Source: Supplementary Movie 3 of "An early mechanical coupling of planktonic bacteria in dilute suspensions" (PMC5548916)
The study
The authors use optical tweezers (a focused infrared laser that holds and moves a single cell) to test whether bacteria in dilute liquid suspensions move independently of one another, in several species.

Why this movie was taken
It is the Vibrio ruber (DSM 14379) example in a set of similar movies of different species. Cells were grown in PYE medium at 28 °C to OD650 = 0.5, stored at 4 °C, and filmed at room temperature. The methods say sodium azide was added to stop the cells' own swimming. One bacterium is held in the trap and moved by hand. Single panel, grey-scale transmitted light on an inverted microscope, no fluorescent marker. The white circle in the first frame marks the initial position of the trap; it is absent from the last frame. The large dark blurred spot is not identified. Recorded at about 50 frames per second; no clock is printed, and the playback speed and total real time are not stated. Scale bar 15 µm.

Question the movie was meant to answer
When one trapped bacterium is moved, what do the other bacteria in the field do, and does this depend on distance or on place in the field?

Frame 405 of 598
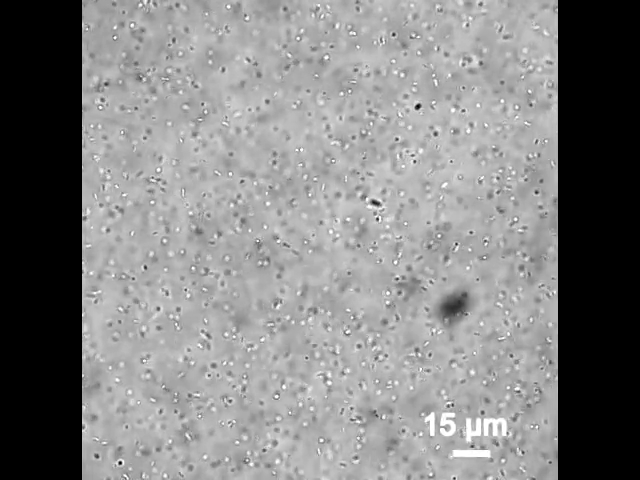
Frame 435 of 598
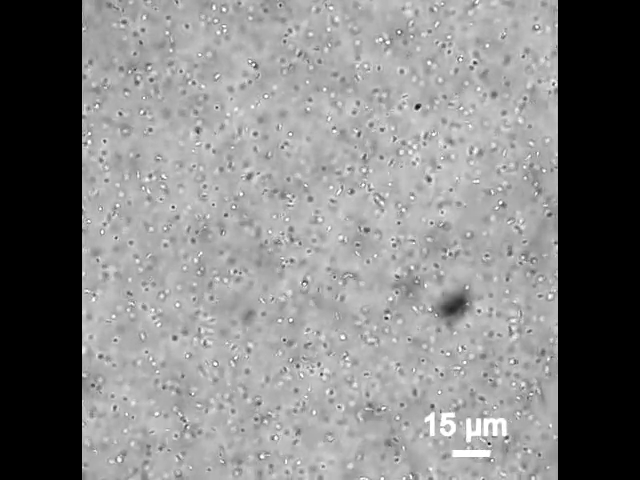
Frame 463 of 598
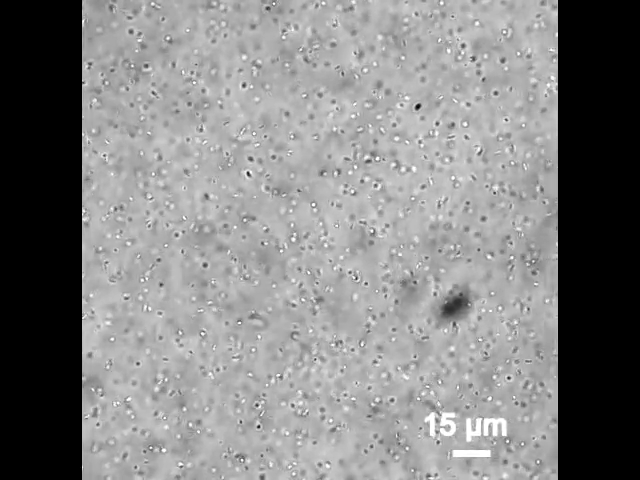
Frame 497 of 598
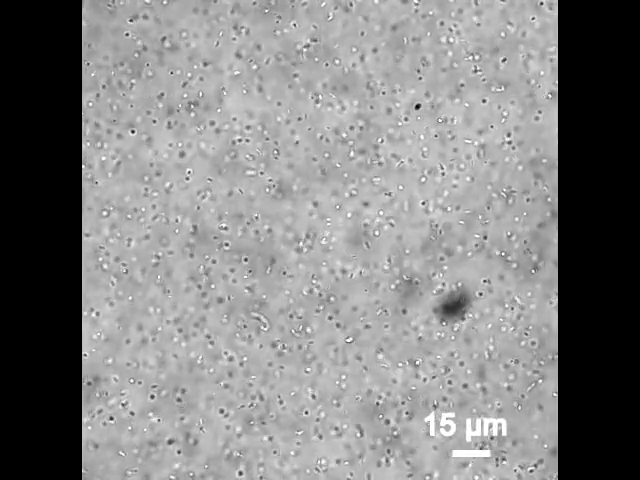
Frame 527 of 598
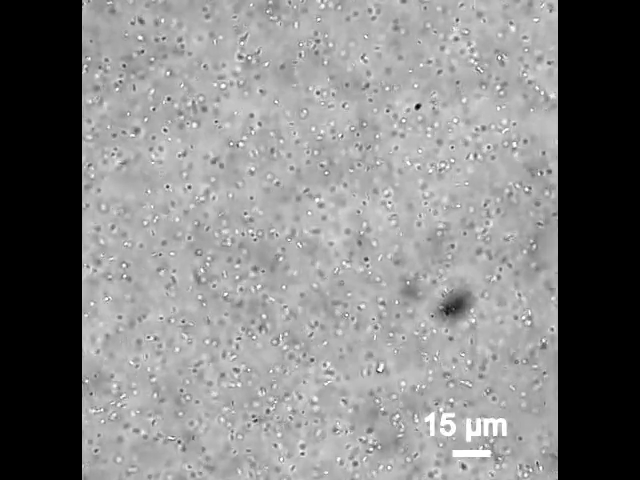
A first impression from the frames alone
Coupling strength changes with the trapped load by more than cell count alone should allow. Neighbours within 15 µm follow by 1.8 µm on a 35 µm stroke while a compact body is held (437-446), and by 3.6-3.9 µm on strokes of 38-39 µm when the image is double (480-520). Over the movie the fraction at 10-30 µm runs from 4 to 12%. Established: two touching cells have well under twice the drag of one, so a threefold range is more than one or two bare cells should give. The ratio of the 40-60 µm to the <15 µm response stays near 0.3 in weak and strong strokes. Inference: a common scale factor fits a changed load better than a changed height above glass, which should also steepen the fall. A cell that brings its own extracellular polymer, or a stack of cells along the beam axis, would do this.

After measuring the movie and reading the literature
Neighbours moved further when trapped body looked double
On one path in one movie, bacteria around a laser-held bacterium were carried about twice as far on three strokes with a double-looking body as on two with a compact one, which ordinary water flow around a bigger load could explain, although only one of two moments when the body grew showed the expected jump.

What is missing comes first. Trapped cells could not be counted along the beam, depth was not measured, no cell-free control exists, and only one of two capture moments shows the expected rise. The cause is inferred.

A dragged bacterium must pull the liquid around it. The first reader saw this pull change strength in a Vibrio ruber movie and suspected the load changed by more than cell number allows.

The change is real on the path I could test. In two strokes with a compact body (438-456) cells within 10 µm moved 2.3 and 1.5 µm; in three with a two-lobed body (481-512) they moved 4.2, 4.2 and 4.6 µm, all strokes being 39-44 µm. The 40-60 µm response stayed near 0.3 of the near response in seven of seven strokes, though the 60-90 µm ratio varied. A stuck spot did not drift and synthetic motion was recovered to 1%. The reader's whole-movie range was not re-measured.

The body visibly changes. One bright dot is held until about 462 and a two-lobed body from about 464. At 469-471 the trap leaves that body, moves on with a compact one, and is two-lobed again by 474. In this stroke the fitted radius rises from 0.72 to 2.1 µm. In the stroke before, it falls from 1.12 to 0.94 µm across the change, against my reading. Overall five of six two-lobed segments exceed all four compact ones; two-lobed segments were also slower on average, but the difference remains where speeds overlap.

Whole-stroke radii were 0.83 and 0.64 µm compact and 1.47-1.49 µm two-lobed; the pooled fit was best without a nearby wall. The compact values suit a bare rod if it is about 1 x 2 µm, which I did not measure. The fall-off is not a perfect match: far fits exceed near fits in ten of ten segments. Blur, whole-field motion or a medium effect could do that, untested. The twofold step exceeds the recalled value for two touching spheres, but a hidden third cell or extended pair suffices.

None of three other movies repeats it cleanly; in S. aureus, equal strokes gave 1.45-2.45 µm while the held clump changed form.

The paper, as far as read, treats the load as one bacterium and rejects simple hydrodynamics from pair experiments; a referee had raised a 1/R response. I found no load analysis there or in five searches.

Conclusion: a real difference on one path of one movie, most likely from trapped load, with polymer neither needed nor excluded.

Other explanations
1. Height above glass. Against: pooled fit error rises steadily with a nearer wall (3721 unbounded, 3848 at 40 µm, 5119 at 3 µm); 5 of 7 strokes fit best unbounded, E and G best at 100 µm with unbounded about equal. Depth itself was not measured. 7%.
2. Own polymer coat or local network. For: step above 1.45, shallower fall-off than simple flow in 10 of 10 segments, extracellular material reported by the paper. Against: compact strokes have ordinary size; a second body is visible. As an extra contributor about 20%; as sole cause about 5%.
3. Stroke speed or direction. For: two-lobed segments were slower on average, and the slowest (D2, 1.9 µm/frame) has the largest radius. Against: where speeds overlap (4.4-5.4 µm/frame) compact gives 0.65, 0.83, 1.12 and two-lobed 1.36, 1.51; both directions occur in each group. 8%.
4. Tracking or trap-position error. For: positions partly read by eye, short segments C2 and D2. Against: whole strokes are long, synthetic motion recovered to 1%, no drift. 5%.

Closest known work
Nearest paper opened: PMC5548916, the source. Same: neighbours follow a dragged trapped bacterium at long range. Differs: it treats the load as one cell and the medium as a network. What is left as new is only the load-dependent response on one path of one movie.
Not opened, title and abstract opening only: PMC10444761 (hydrodynamic correlations of colloid pairs); PMC12310765 (chains of up to ten trapped P. aeruginosa in fibre tweezers); PMC6911073 (stable trapping of single E. coli); PMC4804220 (trapped nanoparticle dimers to tetramers). None mentions neighbour response against trapped load in the part seen. Five searches; Stokes scaling with drag is textbook knowledge, not looked up.

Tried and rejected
Two whole-movie automatic trap tracks failed or jumped. Nine wall heights fitted, worse overall than unbounded. E. coli track locked on a stationary body. P. stutzeri not fitted. Movies 1, 5, 7 and 8 not opened. A randomised null was coded in a check but never printed, so it is no evidence. Elastic recoil not tested. My earlier wording that both size and fall-off follow ordinary viscous flow was too strong: far fits exceed near fits in 10 of 10 segments.

